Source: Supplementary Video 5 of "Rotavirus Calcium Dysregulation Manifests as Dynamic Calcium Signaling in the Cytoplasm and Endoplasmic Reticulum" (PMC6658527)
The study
The authors make cell lines and human intestinal enteroids that stably express genetically encoded calcium sensors, infect them with rotavirus, and follow calcium by long-term live imaging in individual cells or whole enteroids.

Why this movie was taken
It is part of a comparison of rotavirus strains. Confluent MA104 cells (African green monkey kidney) express the cytosolic calcium sensor GCaMP5G (green, brighter when calcium rises). Three panels side by side, labelled: left, mock-inoculated; middle, porcine strain OSUa (tissue-culture attenuated, non-pathogenic in piglets); right, porcine strain OSUv (virulent in piglets). Both viruses were used at a multiplicity of infection of 1. Widefield epifluorescence. The legend gives about 3-9 h post-infection at 1 image/min; the file has 181 frames over 6 h, so about 2 min per frame. The printed clock (0.0 to 6.0 hours) counts from the start of acquisition, not from infection. Scale bar 50 µm in each panel.

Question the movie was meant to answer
How does cytosolic calcium behave over time in individual cells in each of the three conditions, and do the conditions differ?

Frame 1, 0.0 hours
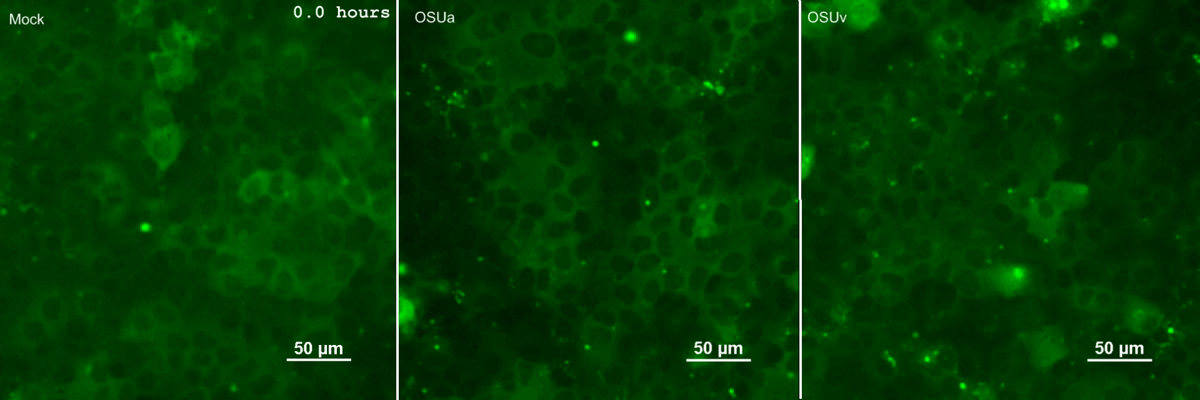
These MA104 cells form a confluent kidney epithelial sheet and are at or near resting calcium in all three conditions, about 3 h after inoculation. GCaMP5G fills their cytoplasm dimly and is largely excluded from the nuclei, which show as dark ovals, most clearly in the OSUa sheet.

A resting cell typically holds cytosolic calcium near 100 nM, roughly ten-thousand-fold below the medium. Plasma-membrane pumps expel calcium and SERCA pumps load it into the ER; release from the ER or entry across the plasma membrane raises it, and GCaMP5G brightens as it binds calcium. Rotavirus is known to disturb this balance: its NSP4 protein acts as a calcium-conducting viroporin in the ER, emptying the store and triggering store-operated entry. The virus needs calcium for outer-capsid assembly. The experiment asks whether infected cells show a steady climb or discrete transients, and whether attenuated and virulent strains differ.

A few cells are already brighter, including some in mock and several in the OSUv field. One frame cannot separate raised calcium from higher sensor expression or from rounded, dying cells; the small bright specks are probably debris or sensor aggregates. No strain difference can be claimed yet, since at this stage NSP4 is probably only beginning to accumulate.

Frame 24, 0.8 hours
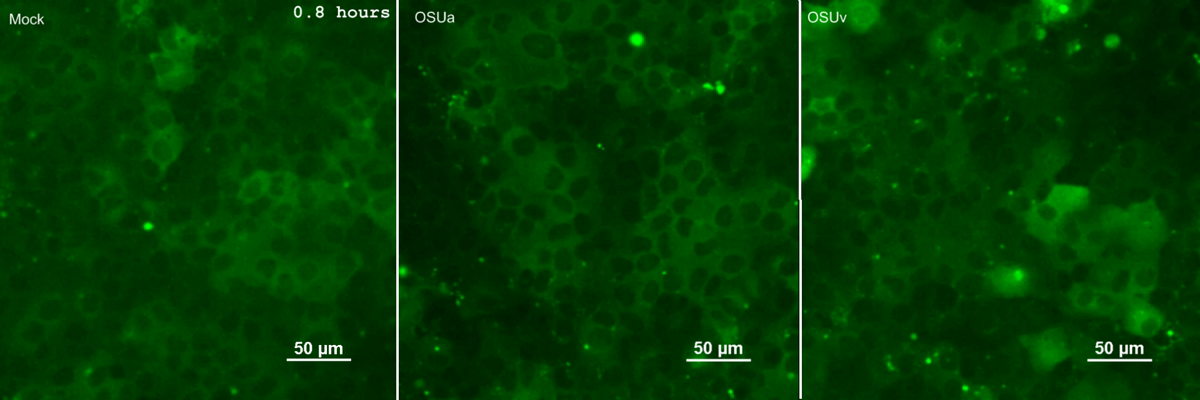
Calcium in the infected sheets is rising in brief bursts rather than climbing steadily, while the mock sheet stays almost flat. In OSUv, cells at the top edge flare by 0.3 h and recover by 0.4 h. A larger neighbouring group there, over 100 µm wide, saturates GCaMP5G at 0.6 h and is back near baseline by 0.8 h, when a different patch of adjoining cells right of centre brightens moderately. OSUa is quieter: the bright cell at its left edge at 0.0 h dims by 0.1 h, so that one was a transient rather than high expression or death, single cells flare at 0.1 h, and at 0.3 h a short row of about half a dozen adjoining cells brightens weakly for one sample.

Recovery within minutes means pumps still clear the calcium. Grouped responses suggest a signal passing between cells; later rotavirus work showed infected cells releasing ADP that acts on neighbours' P2Y1 receptors, and losing P2Y1 abolished the waves (PMC7891116), but gap junctions could also contribute. At MOI 1, roughly a third of cells should escape initial infection, so some responders may be uninfected. OSUv looks more active so far, from few events.

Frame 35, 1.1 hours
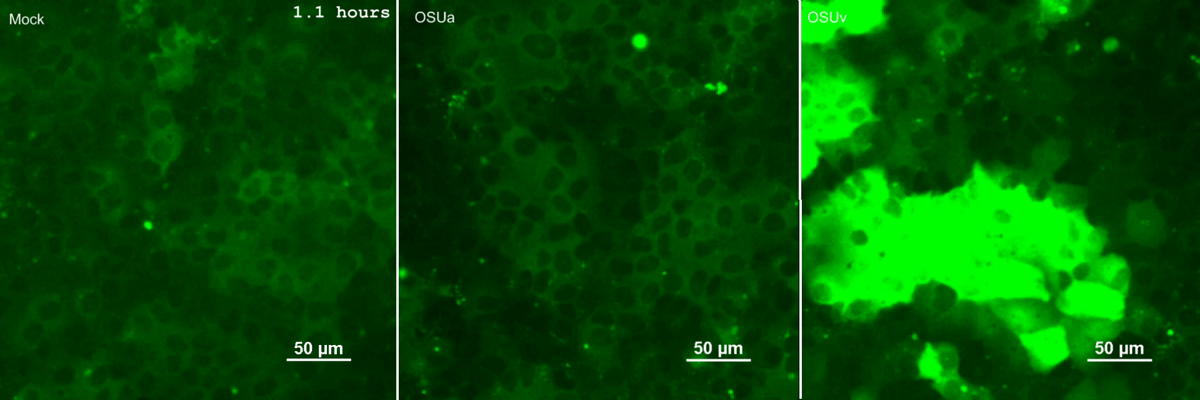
OSUv-infected cells are now recruiting large groups of neighbours into shared calcium surges. Just after 0.8 h a lower-right group nearly 200 µm wide saturates GCaMP5G and is quiet about 2 min later. At 0.9 h a compact cluster does so around the persistently bright cell low in the field, and at 1.0 h an arching band of cells crosses the whole 300 µm width of the field, again gone by the next sample. Another cell then brightens alone minutes before a cluster about 150 µm across flares around it at 1.1 h. Within minutes that cluster too has recovered, and a band about 270 µm wide, dozens of cells, saturates alongside a separate group at the left edge.

Independent bursts are unlikely to align this way. Infected trigger cells probably release a messenger such as ADP, making neighbours empty their ER stores; the weaker cells rimming the 1.1 h cluster fit a signal fading outward. A dark cell at the last band's lower edge shows that not all respond. At 2 min per frame, spread is too fast to trace, so gap junctions remain possible.

OSUa shows one two- or three-cell flare at 1.0 h, and mock stays flat, strengthening the apparent strain difference.

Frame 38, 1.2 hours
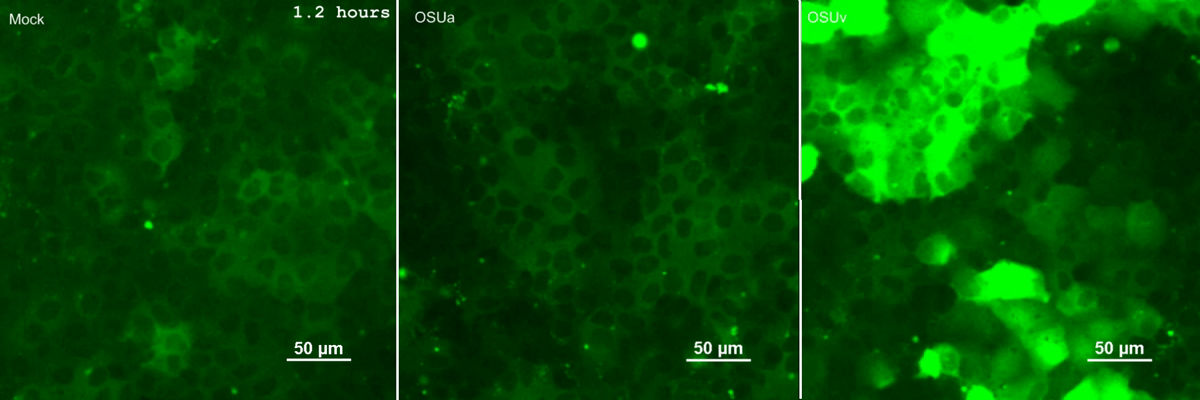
OSUv-infected cells are firing repeatedly, and separate parts of the sheet surge within minutes of each other. The wide band drops to near baseline in about 2 min while cells below it, to the right, flare. About 2 min later many of the same band cells saturate again, joined by neighbours up and to the right. They then recover as a new group of dozens saturates above and to the left.

Firing twice about 4 min apart means the first surge neither emptied the calcium stores for long nor lastingly desensitised the cells. Stores were probably only partly released, or SERCA refilled them quickly. The shifting footprints suggest several trigger cells, each signalling over a limited range. The newest group largely abuts the band, so recent firing may leave cells briefly refractory, though this is a guess.

A few lower cells stay bright between surges and are candidate infected triggers. OSUa shows one brief single-cell flare. In mock, a small cluster brightens modestly, so uninfected cells are not entirely silent.

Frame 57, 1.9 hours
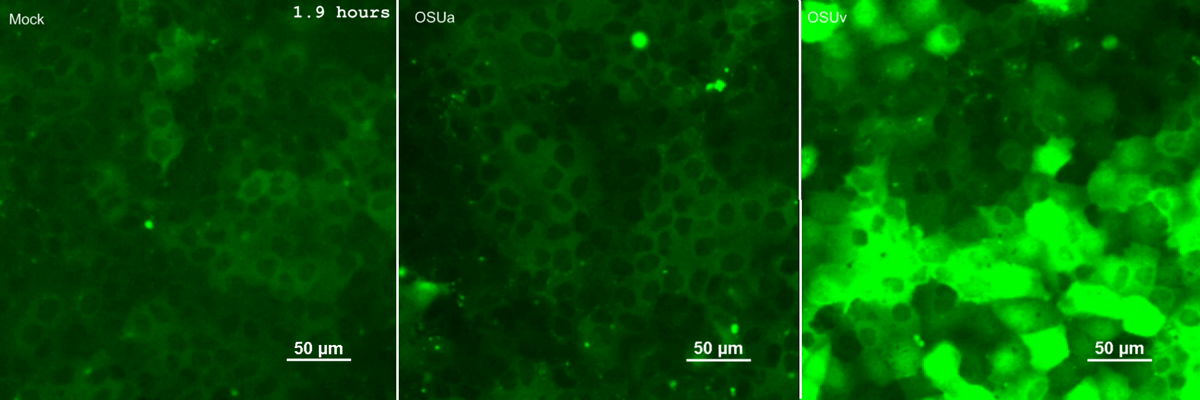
OSUv-infected cells keep producing surges, and the upper group fires again and again. It is quiet by 1.3 h, saturates at 1.4 h over a rounded area about 215 µm wide, then shrinks to a compact central cluster and is dim by 1.5 h. At 1.7 h it saturates once more and recovers within about 4 min; at 1.8 h it fires yet again, now together with a large adjoining group on its lower right. By 1.9 h the upper cells have recovered while cells below them saturate.

On the left, the 1.7 and 1.8 h surges stop at almost the same row of cells as at 1.2 h, yet farther right the 1.4 h surge ran about 50 µm beyond that row. The cells below carry sensor and can respond, so the border probably marks the reach of one trigger cell's signal. It returned although those cells had looked quiet, which weakens my refractory-cell guess. Repeated recovery shows that pumps and stores still work.

OSUa moves beyond one- to three-cell flares: at 1.8 h about twenty adjoining cells on its right side brighten together for one sample. Mock's small cluster has subsided, but another group of about half a dozen cells at the lower-left edge brightens once at 1.6 h, so uninfected cells also share an occasional transient.

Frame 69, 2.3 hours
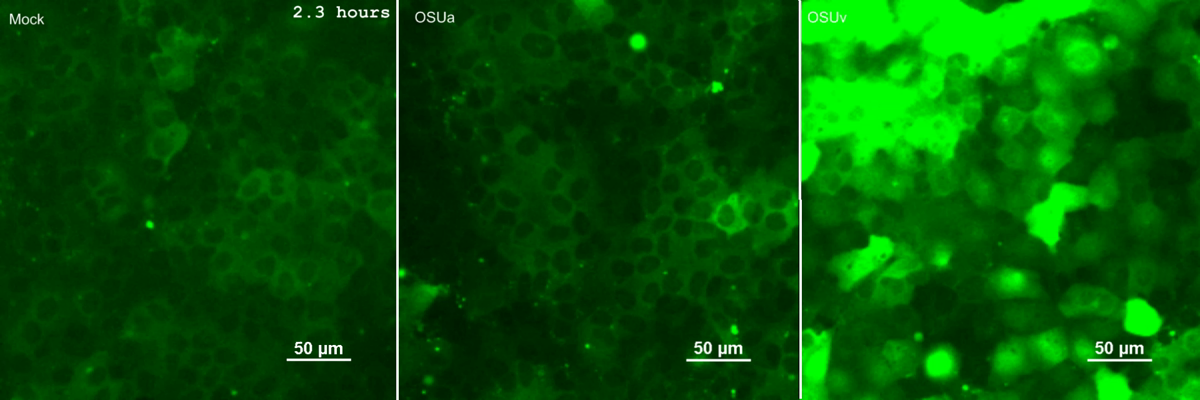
OSUa-infected cells now recruit the same right-side neighbours again, and more strongly. At 1.9 h, only about 8 min after the first group response there, two dozen or more adjoining cells brighten together, with a few more above them, and are dim by 2.0 h. A smaller cluster at the right edge saturates at 2.1 h, and a cell in the group's territory flares at 2.3 h, with weaker brightening next to it. The attenuated strain can therefore trigger group surges too, so the difference from OSUv so far is how often they occur and how far they reach.

OSUv surges now follow one another almost without pause. At 2.1 h a band of cells running from the upper left to the lower left saturates, crossing the earlier border on the left side too. That argues against a fixed coupling limit; the border more likely marks one trigger's reach. The upper-left group saturates again at 2.3 h. Several lower-right cells stay moderately bright between surges, perhaps from NSP4-driven leak outpacing their pumps, although out-of-focus light contributes. Mock stays flat.

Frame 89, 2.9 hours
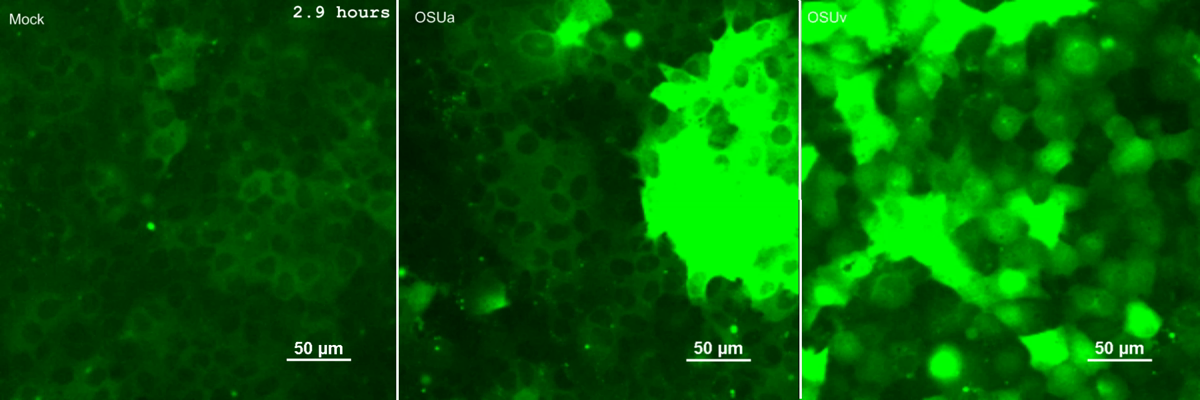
OSUa-infected cells now drive surges as wide as any in OSUv, so my earlier suggestion that the strains differ in reach no longer holds. At 2.6 h most of the upper half of the OSUa sheet saturates at once, a group about 300 µm wide that covers a third of the field and runs past its top edge. About 2 min later nearly all of these cells are dim, while a separate right-side group saturates. A few cells at the top edge stay bright afterwards, the first sustained elevation in OSUa. The right-side territory fires at 2.4, 2.5, 2.6 and 2.7 h, is quiet at 2.8 h, and saturates at 2.9 h over about 250 µm. Its rounded footprint, with dimmer cells along parts of its rim, fits a messenger diffusing from a trigger near or beyond the field edge. Larger footprints could mean more messenger per release, but we may be catching different phases of spread.

OSUv still fires often, with one surge at 2.6 h also filling about a third of the field. More of its cells, especially right of centre and lower right, stay bright between surges. Their clearance is probably falling behind NSP4-driven leak and calcium entry, though rounding and out-of-focus light could contribute. Mock stays almost flat, so the surges continue to track infection.

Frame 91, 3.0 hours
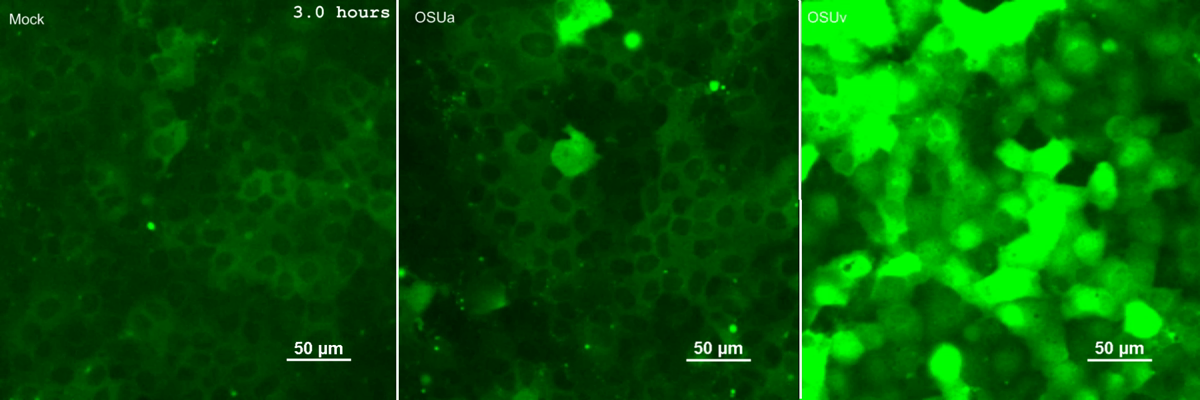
OSUa's wide surge lasts longer than a single sample, then ends across the whole group at once. The saturated patch persists about 2 min later, with a few more cells recruited along its upper edge while some lower-left rim cells fade, as expected if a messenger spreads and then falls below threshold at the margins. By 3.0 h all these cells are back near baseline, so pumps still clear even a saturating load within about 2 min. One cell to the left, outside that footprint, then flares alone. If it is infected, not every transient releases enough messenger to recruit neighbours.

OSUv-infected cells pass activity around the sheet. The left-hand groups recover as a small cluster right of centre fires; next, the upper-left cells saturate again over a larger area and the right-hand cluster extends into an irregular strip. A top-edge group stays saturated throughout, from prolonged elevation or rapid refiring. Mock stays flat.

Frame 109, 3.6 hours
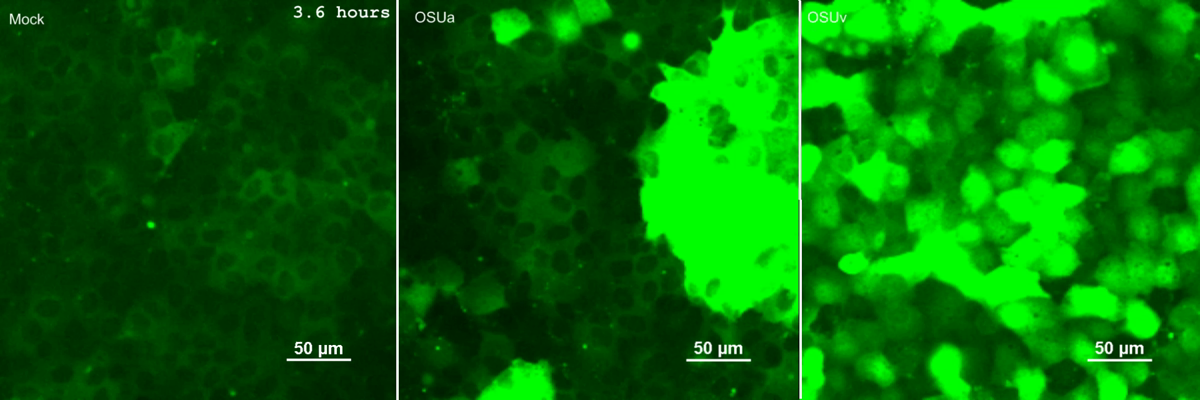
OSUa-infected cells repeatedly trigger the same right-side territory, at irregular intervals. The group saturates at 3.1 h, is at baseline at 3.2 h, saturates again at 3.3 h, recovers by 3.4 h and, after weak, patchy brightening at 3.5 h, saturates at 3.6 h. The shared location points to one persistent trigger near the field edge. Its height goes from about 190 to 225 to at least 260 µm, but the 2.9 h surge already spanned about 250 µm, so reach varies from release to release rather than clearly growing. The 3.5 h patch may be a weaker release or a surge caught starting or ending. Two adjoining cells inside the territory stay dim in all three surges, probably from low sensor expression or failure to respond. A separate lower group, well over 100 µm wide, fires at 3.4 h.

OSUv still shows waves, with the upper-left cells saturating at 3.4 h and largely recovering by 3.5 h. A cluster right of centre, however, is bright in every sample, supporting sustained elevation or near-continuous refiring. Beside it, a smooth bright cell breaks into a few beads within about 6 min at 3.1 h, and the beads fade by 3.4 h. This is the first clear cell death here, probably with loss of sensor. Mock stays flat.

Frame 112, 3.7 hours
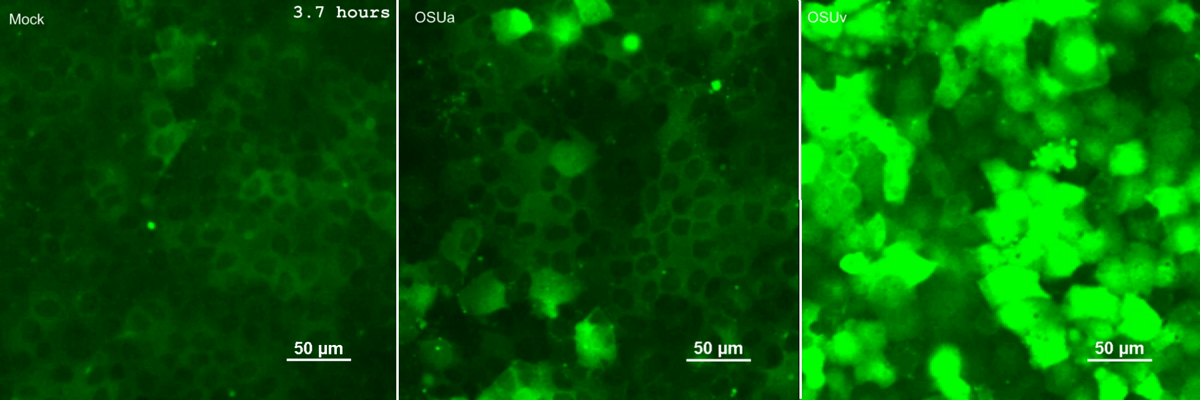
OSUa's right-side territory has now fired twice only about 4 min apart. Its cells return to baseline within about 2 min, saturate again about 2 min later, and are quiet by 3.7 h. Earlier intervals here were roughly 6-12 min, so this is one rapid repeat rather than a regular cycle; it shows that the cells' stores can support a second saturating response within minutes. The footprint repeats almost cell for cell, which supports a fixed trigger. The two dim cells inside do appear to brighten modestly, so low sensor expression now seems likelier than failure to respond, although glare from neighbours may contribute. Several lower-left cells flare separately.

In OSUv, the upper-left cells also recover and refire within about 4 min, while the persistently bright right-of-centre cluster expands into a saturated patch. Just above it, a smooth-edged bright cell sprouts blebs and becomes a clump of small rounded bodies within about 6 min. This is probably another dying cell: calcium overload could be the cause, or its high calcium may accompany death. Mock stays flat.

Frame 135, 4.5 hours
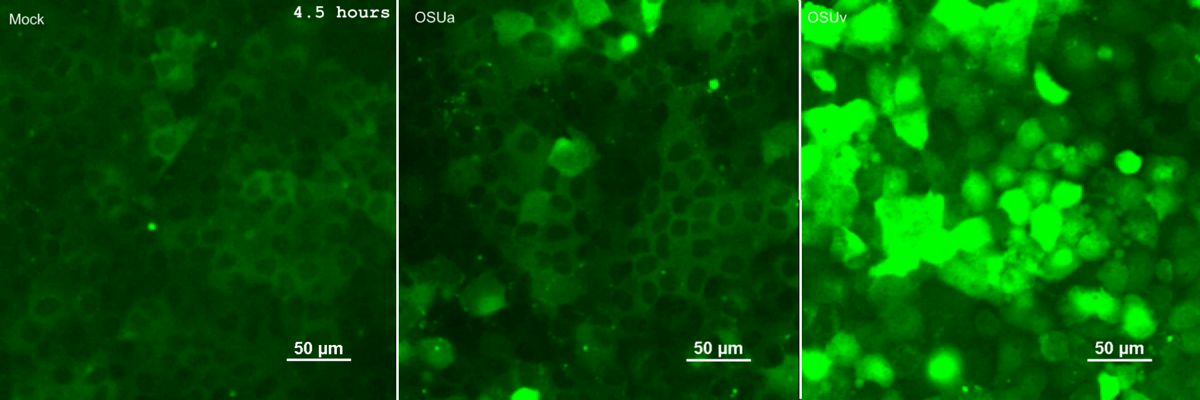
OSUv-infected cells are separating into two behaviours. Cells in the left half and centre still surge and recover: they are mostly dim at 4.0 h, a large central group saturates at 4.1 h, most are dim at 4.2 h, and at 4.3 h the widest surge so far saturates about 40% of the field before much of it clears within about 2 min. Their pumps still work, so many may be uninfected responders or at an earlier stage of infection. The right-of-centre cluster never fully recovers. A further cell there breaks into blebs by 4.0 h, and several neighbours look rounded by 4.5 h, strengthening the link between sustained calcium and death without proving cause. The remains of the cell that blebbed at 3.7 h have dimmed, probably as sensor leaks out.

OSUa cells now surge fully over a second large territory: the lower group, which had fired in part before, saturates about 200 µm wide at 4.0 h, with only its lower part bright at 4.1 h, suggesting another trigger near that edge. The right-side territory fires at 4.0, 4.3 and 4.4 h, at intervals of about 18 and then 4 min, so its trigger keeps no fixed rhythm. Mock stays flat.

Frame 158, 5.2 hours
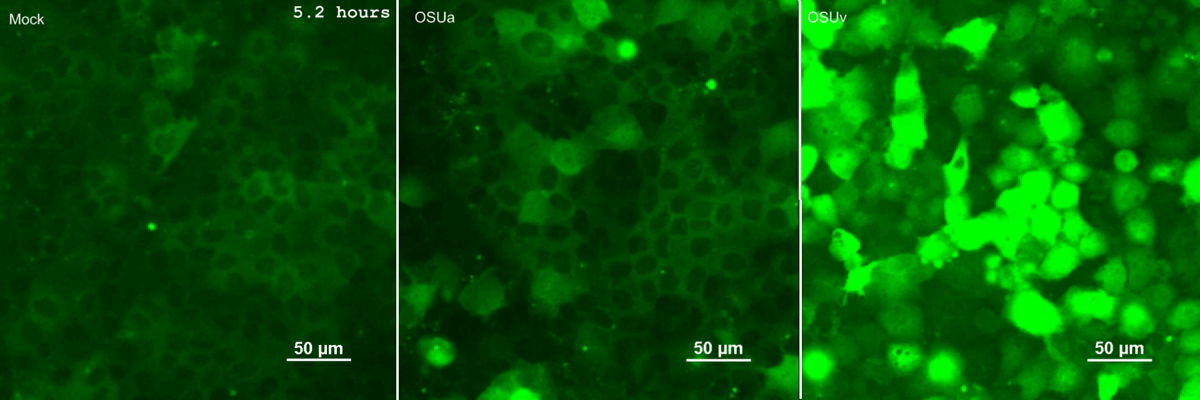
OSUa-infected cells now run at least four signalling territories. At 4.6 h a top-left group about 175 µm wide saturates alone; 2 min later the right-side and lower groups fire together, and all are near baseline 2 min after that. At 4.7 h an upper-middle group saturates with part of the lower one. At 4.9 h the right side fires fully with only part of the lower group; at 5.0 h the lower group fires alone. Just before 5.2 h the upper-middle group and then the right side fire 2 min apart. Territories that fire in changing combinations fit separate triggers better than one shared signal, so the 4.6 h match is probably coincidence. Full recovery at 5.2 h shows most OSUa cells still clear their calcium.

OSUv's left and central cells still surge and recover, with an upper strip and a central patch saturating at 5.0 h. The right-of-centre cluster as a whole stays bright, though its cells fluctuate, and it is a clump of rounded cells by 5.2 h, when an adjoining central cell also breaks into blebs. This is consistent with failing calcium control and advancing cytopathology, though rounding itself thickens cells and adds brightness. Mock is near rest, with one or two cells brightening briefly at 4.6 h.

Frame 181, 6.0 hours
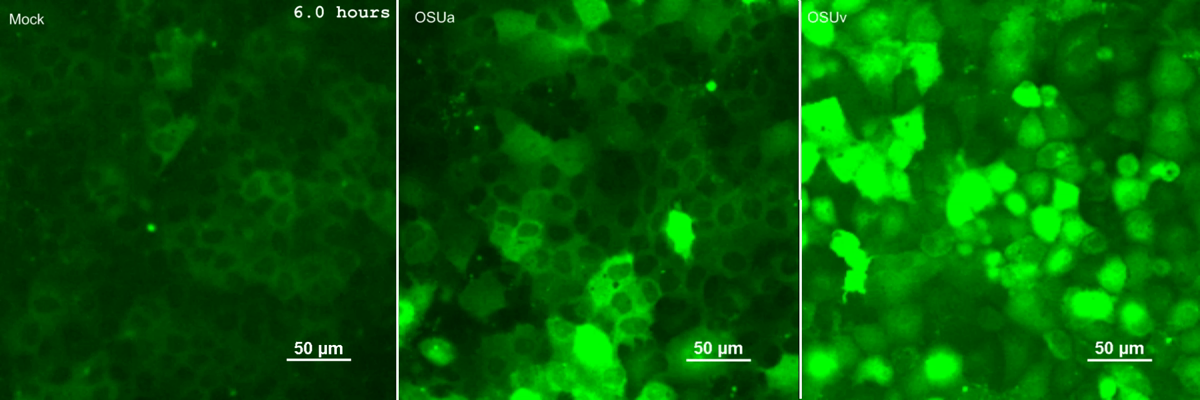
OSUv-infected cells now combine waves, sustained calcium and death. Left of centre, a smooth, bright cell becomes beaded by 5.4 h, is a clump of blebs by 5.5-5.6 h and has dimmed by 5.8 h, probably as dying remains lose sensor. Around it, most of the sheet's upper-left quarter saturates by 5.7 h and about half of it is dim again by 6.0 h, so many neighbours still pump out calcium. The rounded right-of-centre cells stay bright; about a quarter of the field is now bright in nearly every sample, against under 2% in OSUa, though glare adds to the OSUv figure.

OSUa's surges are still increasing. Its upper-middle and lower territories saturate together at 5.3 h, the lower one again at 5.6 h, the upper right and upper middle at 5.8, 5.9 and 6.0 h, and a new lower-right corner group at 5.7-5.9 h. Nearly all recover by the next sample. A bright, round body near the top, present from the start, vanishes by 5.7 h, perhaps a dead cell detaching or rupturing.

Mock stays near rest. Overall, infection brings repeated transients and intercellular surges; OSUv's start earlier, and its sustained calcium and damage go further, although one field per strain cannot exclude unequal infection.

